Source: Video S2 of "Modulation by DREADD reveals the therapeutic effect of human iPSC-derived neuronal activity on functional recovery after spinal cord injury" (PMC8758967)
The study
The authors make neural stem/progenitor cells (NS/PCs) from human induced pluripotent stem cells (clone 414C2), whose neurons express either the inhibitory designer receptor hM4Di fused to mCherry, or mCherry alone as control. The receptor's ligand is clozapine N-oxide (CNO). The cells are tested in culture and transplanted into mice with spinal cord injury.

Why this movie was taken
It is part of the in vitro test of the receptor, probably the mCherry-only control. Neurons differentiated from NS/PCs and cultured for 30 days express the calcium indicator jGCaMP7f under the human Synapsin promoter (green, brighter when calcium rises). Single field; mCherry is not visibly displayed. The printed clock runs from 00:00 to 01:59, read as min:s. CNO (10 µM) was added at 60 s. No scale bar.

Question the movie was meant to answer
What calcium activity do these neurons show before and after CNO is added, and does it differ between the two periods?

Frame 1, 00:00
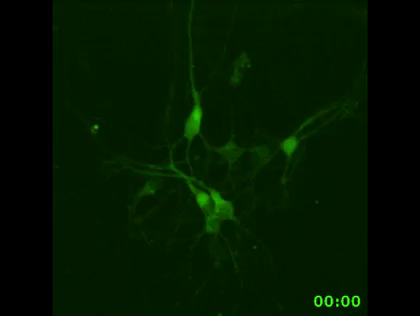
These human iPSC-derived neurons, 30 days into differentiation, form a sparse network whose firing is read out by jGCaMP7f. When a neuron fires, voltage-gated channels admit calcium, which binds the sensor's calmodulin domain and brightens it; pumps and buffers then clear the calcium and the signal falls over roughly a second or less after brief firing. Synaptic input through the meshed neurites can make neighbours fire together.

CNO at 60 s tests whether this activity changes. In hM4Di neurons it would engage Gi/o signalling, which in other neurons opens GIRK potassium channels and suppresses transmitter release. If this is the mCherry-only control, as is likely, CNO has no designer receptor to act on, so any change would point to off-target effects, the addition itself or spontaneous drift.

The neurons are in the pre-CNO baseline. They have neuronal shapes: one elongated soma sends out a long, thick process, a tight cluster of somata extends shared-course neurites, and a dim multipolar cell lies between the elongated neuron and a rounder, bright one. The cells differ in brightness, but one frame cannot separate resting calcium or ongoing firing from differing sensor expression. The granular, process-free clump is probably a dying cell or debris.

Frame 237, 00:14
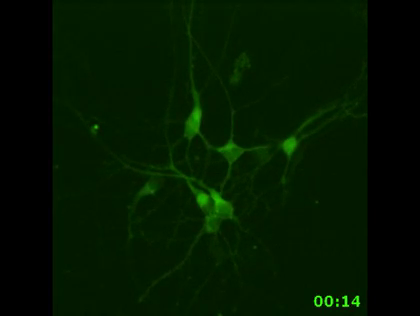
The network is spontaneously active before CNO. The multipolar neuron, dim at the start, shows two calcium rises, near 5 s and again at 14 s, when its soma and radiating neurites brighten together. It was therefore near resting calcium at first, not simply poor in sensor. Calcium throughout the arbor suggests action potentials or a short burst opening voltage-gated channels.

The small round neuron at the cluster's edge also fires twice, near 7 and 13 s, filling its soma, its forked process and fine neurites below the cluster. It follows the multipolar neuron by about 2.5 s the first time but leads it by about 1 s the second, so neither cell simply drives the other.

Both signals jump within about a second and then fade smoothly over several seconds. Slow calcium clearance after a burst would do this; continued, declining spiking is also possible.

A long process leaving the far side of the soma cluster brightens only with the multipolar neuron, so it probably belongs to that cell, passing the cluster. The bright round neuron shows small rises every few seconds on a high signal, which suggests near-continuous firing. The granular clump stays inactive, consistent with debris.

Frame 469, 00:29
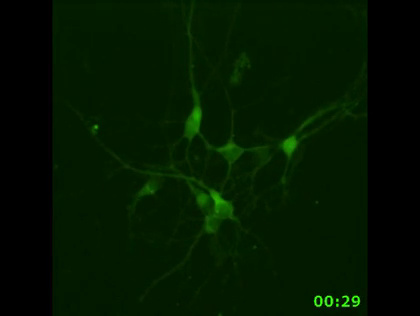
The multipolar neuron completes another cycle. Its calcium declines after the 14 s event, is near its resting level by about 22-27 s, then rises again by 29 s in the soma and neurites. Baseline firing is therefore recurrent but irregular, with events near 5, 14 and 29 s. The slow fall again outlasts the sensor's own decay after a brief event, so declining spiking or slow calcium clearance probably prolongs it.

The long process beyond the soma cluster fades and re-brightens with this neuron a third time. That makes chance less likely and favours one continuous cell.

The small round neuron and its ascending neurite, bright at 13-14 s, also lose calcium and have not yet risen when the multipolar neuron starts.

The bright round neuron keeps making small rises every few seconds without returning to a dim resting state, and a dim neuron apart from the cluster, with a hooked process, does the same on a smaller scale. These two cells therefore seem to fire almost continuously, while the multipolar and small round neurons fire in separate bursts. The elongated neuron dims slowly, as the debris does, so bleaching or focus may contribute.

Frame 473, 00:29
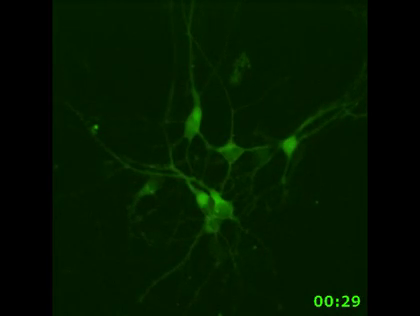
The small round neuron at the cluster's edge now joins the event, about 0.3 s after the multipolar neuron. Its soma brightens sharply, along with the process it sends out, which forks into an ascending neurite and a branch beside the neighbouring bundle.

Calcium throughout its soma and neurites points to action potentials rather than a local signal. A subsecond lag fits excitatory synaptic drive passing through the network, perhaps via intermediate cells, or a common input that brings this neuron to threshold later. The movie cannot tell which cell drives which, and near 13 s the small round neuron fired first.

The multipolar neuron stays elevated, and its finer distal branches become easier to follow. Thin neurites below the cluster brighten with the small round neuron, as they did near 13 s, so they are probably its own branches rather than newly recruited cells. The bright round neuron makes one of its small rises; the elongated neuron shows none. Before CNO, then, this network can fire nearly synchronously, though not all cells visibly participate.

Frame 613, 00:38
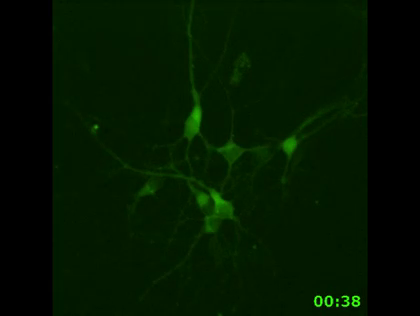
The network recovers from the 29 s event and starts another by 38 s, still before CNO. Calcium in the multipolar neuron and the small round neuron drains gradually through about 35-37 s. The multipolar neuron's soma and neurites then brighten again, and so does the long process beyond the soma cluster, now paired with it a fourth time. Intervals of roughly 9, 15 and 9 s suggest irregular bursts, probably set by recurrent excitation and recovery from synaptic depression or after-hyperpolarisation.

The elongated neuron also becomes brighter in its soma and long process, by roughly 15%, but it starts near 35 s, about three seconds before the multipolar neuron, and climbs slowly. That fits a modest spike train partly hidden by the soma's bright background, and it is not recruitment by this burst. The small round neuron and its forked process remain dim, but it joined late at 29 s, so it could still follow. Participation therefore seems to vary between events, which matters when comparing activity after CNO.

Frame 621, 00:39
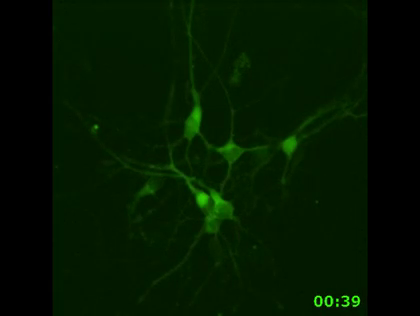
The small round neuron at the cluster's edge has now joined this event, again about 0.3 s after the multipolar neuron, as at 29 s. Its soma and forked process start to brighten while the multipolar cell is already active, then rise steeply within about half a second, and its ascending neurite can be traced much farther. The rise throughout the cell fits a burst of action potentials.

Two such close pairings suggest real coupling, through a polysynaptic path or a shared input that brings the small neuron to threshold later. The order is not fixed, however: near 13 s the small round neuron fired about 1 s before the multipolar neuron, and near 7 s it followed by about 2.5 s.

The multipolar neuron's calcium is almost at its peak. Fine branches below the cluster brighten with the small round neuron, as in its earlier bursts, so they are probably its own. The elongated neuron's soma stays near the top of its slow rise while its long process levels off. This baseline therefore contains recurrent network bursts with loose coupling before any CNO.

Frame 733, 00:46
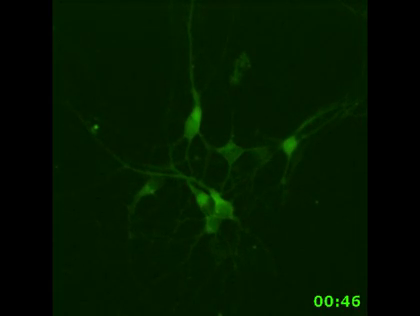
The two bursting neurons fall silent after the 38-39 s event and clear the calcium they took in. The multipolar neuron loses signal steadily from about 40 s. By 46 s its soma is dim and its upper neurite is barely traceable, as is the long process beyond the soma cluster, which fades with it again. The small round neuron, which peaked highest, declines over the same seconds with its forked process, and no faster or slower pattern separates the two cells.

Neither cell shows a second rise. The smooth fall, roughly halving every four to five seconds in the multipolar soma, suggests that pumps and exchangers clear calcium slowly, with any further firing tapering off. Thin neurites empty quickly because they have much membrane for little volume, although their faint signal also drops out of view sooner.

The bright round neuron and the dim neuron with the hooked process keep making small rises, so the network is not wholly quiet. The bright round neuron's signal eases somewhat, and the elongated neuron's falls back from its slow rise. Quiet spells of several seconds in one cell therefore occur without CNO, so a short pause in that cell after 60 s would not by itself indicate suppression.

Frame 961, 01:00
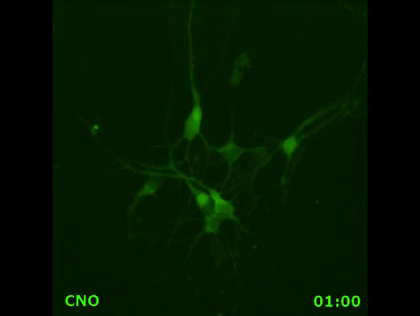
The bursting neurons leave their quiet spell before CNO arrives, and now fire partly apart. The small round neuron at the cluster's edge brightens with its forked process near 49 s while the multipolar neuron stays near resting calcium. It can therefore fire without a visible multipolar burst, through its own excitability or another input, which weakens the idea that it is simply downstream.

The multipolar neuron bursts near 55 s, about 16 s after its last event, filling its soma and neurites with calcium. The long process beyond the cluster brightens with it a fifth time, in keeping with one continuous cell. The small round neuron brightens again near 57 s, a lag of about 2.6 s rather than the 0.3 s of 29 and 39 s, so this may be a separate burst.

The bright round neuron and the dim hooked neuron keep up their small, frequent rises. When CNO is marked at 60 s, the multipolar and small round neurons are already clearing calcium from these bursts. Those declines cannot be a drug effect; the test is whether, and when, the next activity comes in each cell.

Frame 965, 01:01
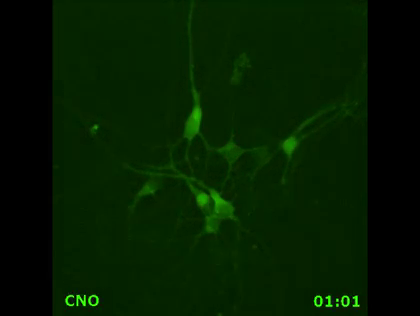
The network shows no clear new response in the first second after CNO is marked. The multipolar neuron's soma keeps about the same signal, still coming down from its 56 s burst, and the small round neuron at the cluster's edge, the elongated neuron and the bright round neuron hold steady. No cell starts a calcium rise.

The finest neurites, below the cluster and at the far ends of the long processes, drop out of view, but this is not good evidence that they stopped firing. Cell-free areas brighten at the same time and the inactive debris loses detail too, so a field-wide loss of contrast, from the addition or from the video itself, can explain it.

One second is also too short to judge the drug: CNO must mix and reach the cells, and even in hM4Di neurons Gi/o signalling generally takes seconds or more to build. With baseline gaps of up to about 17 s, the absence of a burst here says nothing yet about suppression.

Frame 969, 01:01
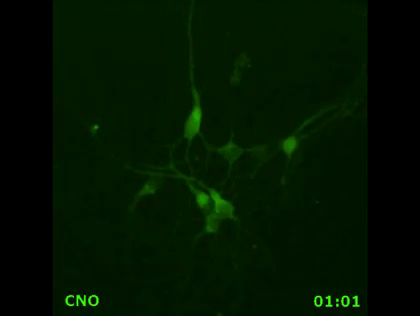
The neurons still show no calcium response to CNO; the multipolar neuron keeps coming down, at most slightly, from its last burst. The elongated neuron, the bright round neuron and the small round neuron at the cluster's edge all hold nearly the same somatic signal, and none starts a rise.

The bright round neuron's processes and the elongated neuron's long process look dimmer, but the cell-free areas and the inactive debris darken with them within the same second. Calcium clearance in neurons could not darken those places, so this is mostly the field-wide offset seen just after the addition now reversing. That supports reading the earlier loss of fine neurites as an artefact of the addition or the video rather than as silenced firing. Only about seven seconds have passed since the multipolar neuron's last burst, well within baseline gaps, so suppression cannot yet be judged.

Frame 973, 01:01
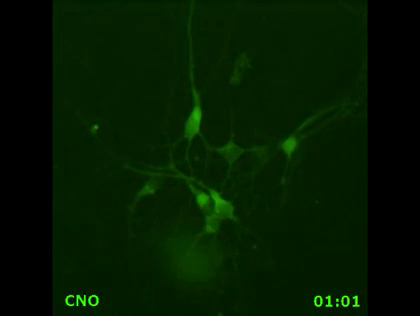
The neurons still do not respond to CNO. The multipolar neuron stays near the level it reached after its 56 s burst, and the somata of the elongated neuron, the bright round neuron and the clustered cells hold steady, so no calcium rise starts.

The one clear change is a broad, soft glow that appears within a second just below the soma cluster, where no cell body was in focus. It has no soma outline or branching neurites, and no neighbouring neuron brightens with it. It is probably a loose fluorescent cell or debris, or the pipette tip, above the focal plane during the addition. An out-of-focus neuron firing cannot be fully excluded. Light from this glow could be mistaken for activity in the cluster's descending neurites.

Some fine neurites are easier to trace again, but the background lifts too, so this is weak evidence of firing. If liquid is still moving, CNO may not yet be evenly mixed.

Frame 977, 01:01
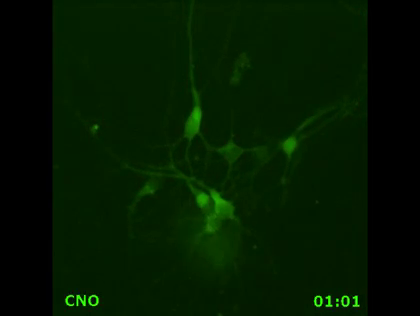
The neurons still show no calcium response to CNO. The multipolar neuron holds its post-burst level, and the elongated neuron, the bright round neuron and the two brightest cells of the cluster stay steady, with no rise spreading into their neurites.

The soft glow below the cluster has shifted toward it within the same second, its centre moving by more than a soma's width while the attached cells stay put. An anchored neuron filling with calcium would brighten in place, so my earlier allowance for an out-of-focus neuron firing now looks unlikely. The glow is probably a loose cell or debris carried above the focal plane by fluid still moving after the addition, though a moving pipette tip remains possible.

The lowest soma in the cluster looks slightly brighter and patchier, but the glow now reaches it and could add that light, so I would not call this firing. Continued flow would also mean that CNO is still mixing.

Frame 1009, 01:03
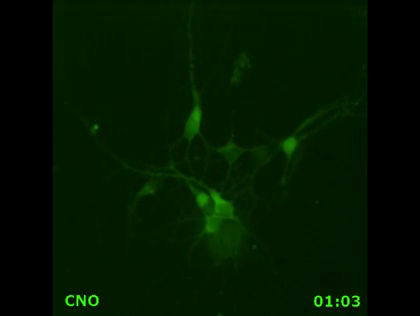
The network still produces no burst after CNO, and its steadily active cells begin to lose calcium. The bright round neuron makes one more small rise, peaking a little before 63 s, and then starts to fall. The elongated neuron's soma and long process dim by nearly a fifth in two seconds, and the dim hooked neuron also drifts down without its usual small rises. Since several cells fall while the debris changes little, less firing is likely, although a slight focus step at the addition may contribute.

The lowest soma of the cluster looks brighter and more even, but the soft glow has just moved over it and adds light there, so this is not evidence of calcium entry.

The multipolar neuron shows no new rise, about nine seconds after its last burst. That is still within its baseline gaps, so for this cell it is no evidence of suppression.

The glow comes to rest against the cluster and then contracts into a rounder body. A loose cell or debris settling toward focus fits this better than a pipette tip.

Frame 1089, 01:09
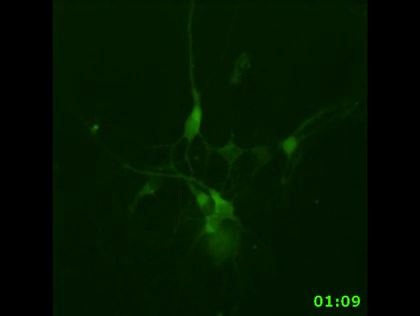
The network becomes unusually quiet in the nine seconds after CNO, and this now reaches cells that had been active throughout the baseline. The bright round neuron loses calcium steadily in its soma and both sets of processes, down by roughly a third since its last small rise near 63 s, and the small rises that rode on its signal every few seconds have stopped. The dim hooked neuron declines and stays flat in the same way. The inactive debris holds its brightness, so a focus change cannot explain losses of this size. Much of the bright round neuron's high baseline signal was therefore active calcium, not just sensor expression.

The multipolar and small round neurons only finish clearing calcium from their bursts at 55 and 57 s. About 14 s have passed since the multipolar neuron's burst, still within its longest baseline gap of about 16 s, so its own silence is not yet unusual.

The elongated neuron is different: after dips near 64 and 68 s its soma, long process and basal branches brighten again, so it is not silenced.

Reduced drive across the network could come from CNO, from an off-target action, or from the disturbance of adding liquid. The soft glow stays beside the cluster, consistent with a settled loose cell or debris.

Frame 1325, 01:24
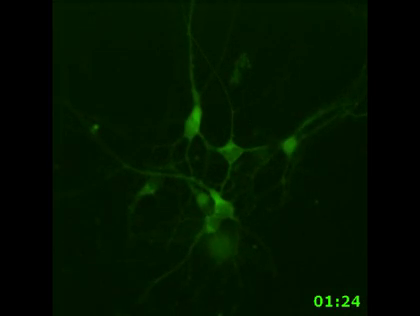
The network restarts under CNO after a pause shared by several neurons, so the drug has not abolished their excitability. The dim hooked neuron resumes its small rises first, near 75 s. The bright round neuron, whose signal has sunk to about half its baseline level, then bursts near 81 s through its soma and processes. The multipolar neuron follows about 1 s later, near 82 s, filling its soma and radiating neurites, and the long process beyond the soma cluster brightens with it a sixth time. Both are already past their peaks at 84 s.

The silence lasted about 15 s in the hooked neuron, 19 s in the bright round neuron and 28 s in the multipolar neuron, against baseline gaps of a few seconds in the first two and at most 16 s in the last. Such an overlap is hard to put down to chance in each cell. A brief effect of CNO or a disturbance from the addition would both fit; nothing here separates them. Recovery within half a minute fits the likely mCherry-only control but does not prove it.

The bright round neuron's rise looks large because it starts from a drained cell; its peak only reaches about its baseline level. The elongated neuron kept fluctuating through the pause. The small round neuron remains dim, about 27 s after its last burst.

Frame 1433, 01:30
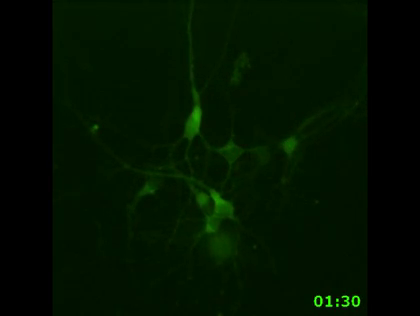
The network winds down from its 82 s burst without starting another in the same cells, and its neurons clear calcium much as they did before CNO. The multipolar neuron loses signal steadily: its ascending neurite is barely traceable by 90 s and its soma is clearly dimmer. The long process beyond the soma cluster fades over the same seconds, so its continuity with this neuron also holds during recovery. The soma's signal halves in about 4.6 s, against 4-5 s after its 14 and 39 s bursts, so calcium clearance shows no obvious change under CNO.

The bright round neuron's soma and processes fade back towards the low level reached during the pause, without the small frequent rises of the baseline, so its steady firing has not yet returned. The hooked neuron keeps making small rises, and the elongated neuron fluctuates.

The small round neuron at the cluster's edge shows no burst, and its silence has now lasted about 33 s, roughly twice its longest baseline gap. It joined the multipolar neuron within about 0.3 s at 29 and 39 s, but at other times fired alone or out of order, so one missed event cannot show weaker synaptic drive.

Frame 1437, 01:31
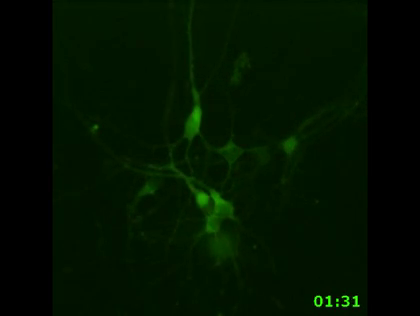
The small round neuron at the cluster's edge now fires under CNO, so the drug has not silenced this cell either. Within about a second calcium rises sharply in its soma and fills its forked process: the ascending neurite and the branch beside the neighbouring bundle both stand out again, as do fine neurites below the cluster. The bundle itself does not brighten with them, so this is one cell's calcium rise rather than a field-wide change. A rise this fast throughout the cell fits a burst of action potentials, and it reaches about the level of the baseline bursts.

This ends a silence of about 34 s, twice the cell's longest baseline gap of about 17 s and the longest pause of any neuron here. Recovery across the network is therefore staggered.

The multipolar neuron stays low, still recovering from its 82 s burst, and the bright round neuron keeps fading. The burst comes about nine seconds after the multipolar neuron's, so it is probably separate, like the solo firing at 49 s. Intrinsic excitability or another input could drive it.

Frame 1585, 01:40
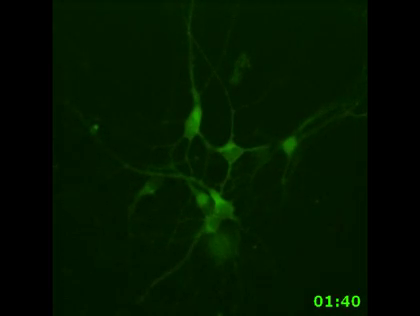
The network keeps firing under CNO, one cell after another. The small round neuron peaks near 92 s, then clears calcium over several seconds. Near 96 s calcium fills the bright round neuron's soma, its paired long processes and fine branches reaching toward the cluster, so this is a whole-cell burst. It is already fading when the multipolar neuron, still low at 99 s, fires near 100 s.

The bright round neuron leads by about four seconds here but by only about one second at 81-82 s. So variable a lag argues against direct synaptic drive; a slow shared input or chance remains possible. Between bursts its calcium sinks to about half the baseline level, so it has changed from frequent small rises to separate, well-spaced bursts. That is a change in firing pattern rather than new activity in a previously silent cell.

The multipolar neuron's interval is now about 18 s, down from 28 s and only slightly longer than its longest baseline interval of about 16 s, so the long pause is not lasting. Its descending neurite reaches the cluster as the long process beyond brightens a seventh time, favouring one continuous cell passing the cluster.

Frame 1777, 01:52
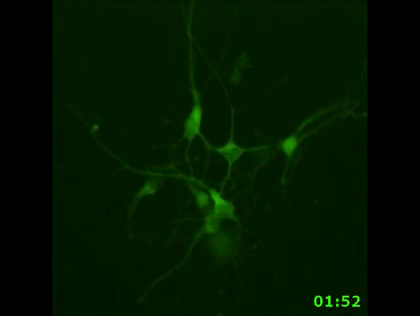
The network keeps bursting nearly a minute into CNO, at a pace close to baseline. The multipolar neuron clears calcium from its 100 s burst until about 110 s, then fires again near 112 s, its soma and neurites brightening together. Its last two intervals, about 18 and 12 s, lie close to the 9-16 s seen before CNO, so lasting suppression looks unlikely in this cell, as expected if hM4Di is absent.

The bright round neuron bursts near 105 s and again near 109 s, each time filling its long processes and the fine branches reaching toward the cluster. It does not drain between them, so the second burst builds on the first and carries its calcium above its baseline level; its frequent firing is returning. The second burst precedes the multipolar neuron's by about three seconds, but the first recruits no visible response from it. Drive from this cell is therefore not sufficient, perhaps because the multipolar neuron was still recovering, or the two fire independently.

The long process beyond the cluster stays dark through both those bursts and returns only with the multipolar neuron, strengthening the case for one continuous cell. The small round neuron at the cluster's edge is still dim, at most just beginning to rise.

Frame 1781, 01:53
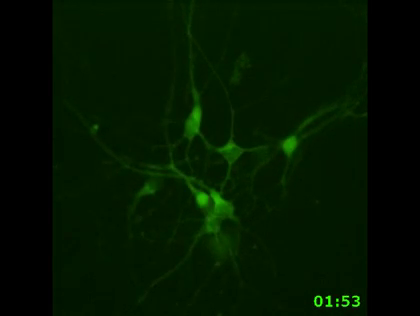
The small round neuron at the cluster's edge now joins the multipolar neuron's burst, so the paired firing seen in baseline still works under CNO. Within about a second calcium rises sharply in its soma and fills its forked process, making the ascending neurite and the branch beside the bundle traceable again. The rise runs through the whole cell, so it is probably a burst of action potentials. It comes about 22 s after this cell's previous burst, still longer than its baseline gaps.

The multipolar neuron was already active and stays elevated, with a lag of about 0.6 s against 0.3 s at 29 and 39 s. Relayed synaptic drive or shared input would fit, and the events the small round neuron missed at 82 and 100 s look like variable participation rather than lost coupling.

Fine neurites below the cluster brighten too, as in every burst of the small round neuron, alone or paired, so they are probably its own branches. The bright round neuron begins another rise at almost the same moment, making this the most widely shared event since CNO. The elongated neuron holds roughly steady.

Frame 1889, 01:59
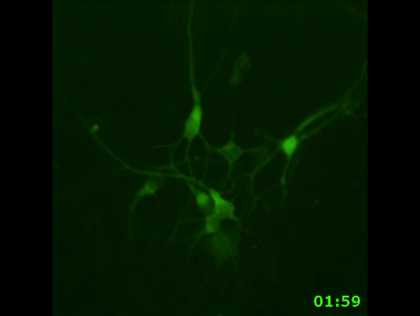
The multipolar neuron and the small round neuron wind down from their joint burst and clear calcium over about six seconds, much as they did before CNO; the long process beyond the cluster fades again with the multipolar cell. Other neurons stay active. The bright round neuron makes repeated small rises about every two seconds on a signal that is now above its baseline level, and its fine branches become clearer, so its frequent firing has returned. The dim hooked neuron shows its largest rise of the movie, near 115-117 s, through its soma and curved process.

Across the movie, the multipolar neuron burst five times before CNO and three times after, and the small round neuron six times and twice. The difference comes mainly from a pause that began soon after the addition and also took in the bright round and hooked neurons. It lasted from about 15 s to 34 s depending on the cell, and every one of these cells then fired again. CNO therefore did not silence this network lastingly. That fits the likely mCherry-only control, but one field cannot tell whether the brief shared pause came from CNO or from adding liquid.

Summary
These iPSC-derived neurons fire spontaneously: action potentials open voltage-gated calcium channels, jGCaMP7f brightens through soma and neurites within about a second, and the signal fades over several seconds as pumps and exchangers clear calcium. Before CNO, the multipolar neuron burst near 5, 14, 29, 39 and 55 s and the small round neuron at the cluster's edge near 7, 13, 30, 39, 49 and 57 s, sometimes together, sometimes apart. The bright round neuron and a dim neuron with a hooked process made small rises every few seconds. After CNO at 60 s these four cells shared a pause. The bright round neuron's signal drained to about half while debris held its brightness; the elongated neuron dipped briefly and kept fluctuating. Activity returned in turn: hooked neuron near 75 s, bright round 81 s, multipolar 82 s, small round 91 s. The multipolar neuron burst again near 100 and 112 s, the small round neuron near 113 s, and the bright round neuron ended above its baseline level. The moving glow below the cluster was probably loose material carried by the addition.

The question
The neurons show irregular, partly synchronous activity both before and after CNO, so CNO did not silence them lastingly. The periods do differ: a network-wide pause of about 15-34 s, depending on the cell, follows the addition. The multipolar neuron burst five times before and three times after, with one gap of 28 s and later intervals of about 18 and 12 s (baseline 9-16 s). The small round neuron fired six times and then twice, with gaps of 34 and 22 s (baseline at most 17 s). Calcium clearance did not change. The stretches from 61 to 82 s, and the bursts at 39, 82, 91 and 113 s, show this best. In the paper's companion recording, whose frames do not name the line, all 12 somata measured were active before CNO; five showed no clear event afterwards, and most others restarted only 20-43 s later. Recovery of all four paused cells here is milder, which fits mCherry-only neurons but does not identify the line. One field without a vehicle addition cannot say whether CNO or the addition caused the pause.

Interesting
1. Four neurons paused together after the addition and restarted one by one. This could be a disturbance from adding liquid, an off-target CNO action, or a weak receptor effect if the line is not the control. The pause: fairly confident; its cause: unsure. Vehicle addition in the same field, and repeated fields, would separate these.

2. The bright round neuron changed from frequent small rises to silence, then to separate bursts, then back to frequent firing. Its high baseline signal was thus largely active calcium. This could reflect gradual return of excitatory input or of its own pacemaking. The pattern is clear, the cause uncertain; patch-clamp recording with glutamate-receptor blockers would test it.

3. The small round neuron followed the multipolar neuron within 0.3-0.6 s at 29, 39 and 113 s, but led it by about 1 s near 13 s and fired apart at 49 and 91 s. Loose coupling or shared input fits better than a fixed chain. Moderately sure; paired recordings would test it.

4. The long process beyond the cluster brightened with the multipolar neuron at every burst and never with the others, so it is probably its own neurite passing the cluster and should not be counted as a second cell. I am fairly confident; dye filling would settle it.

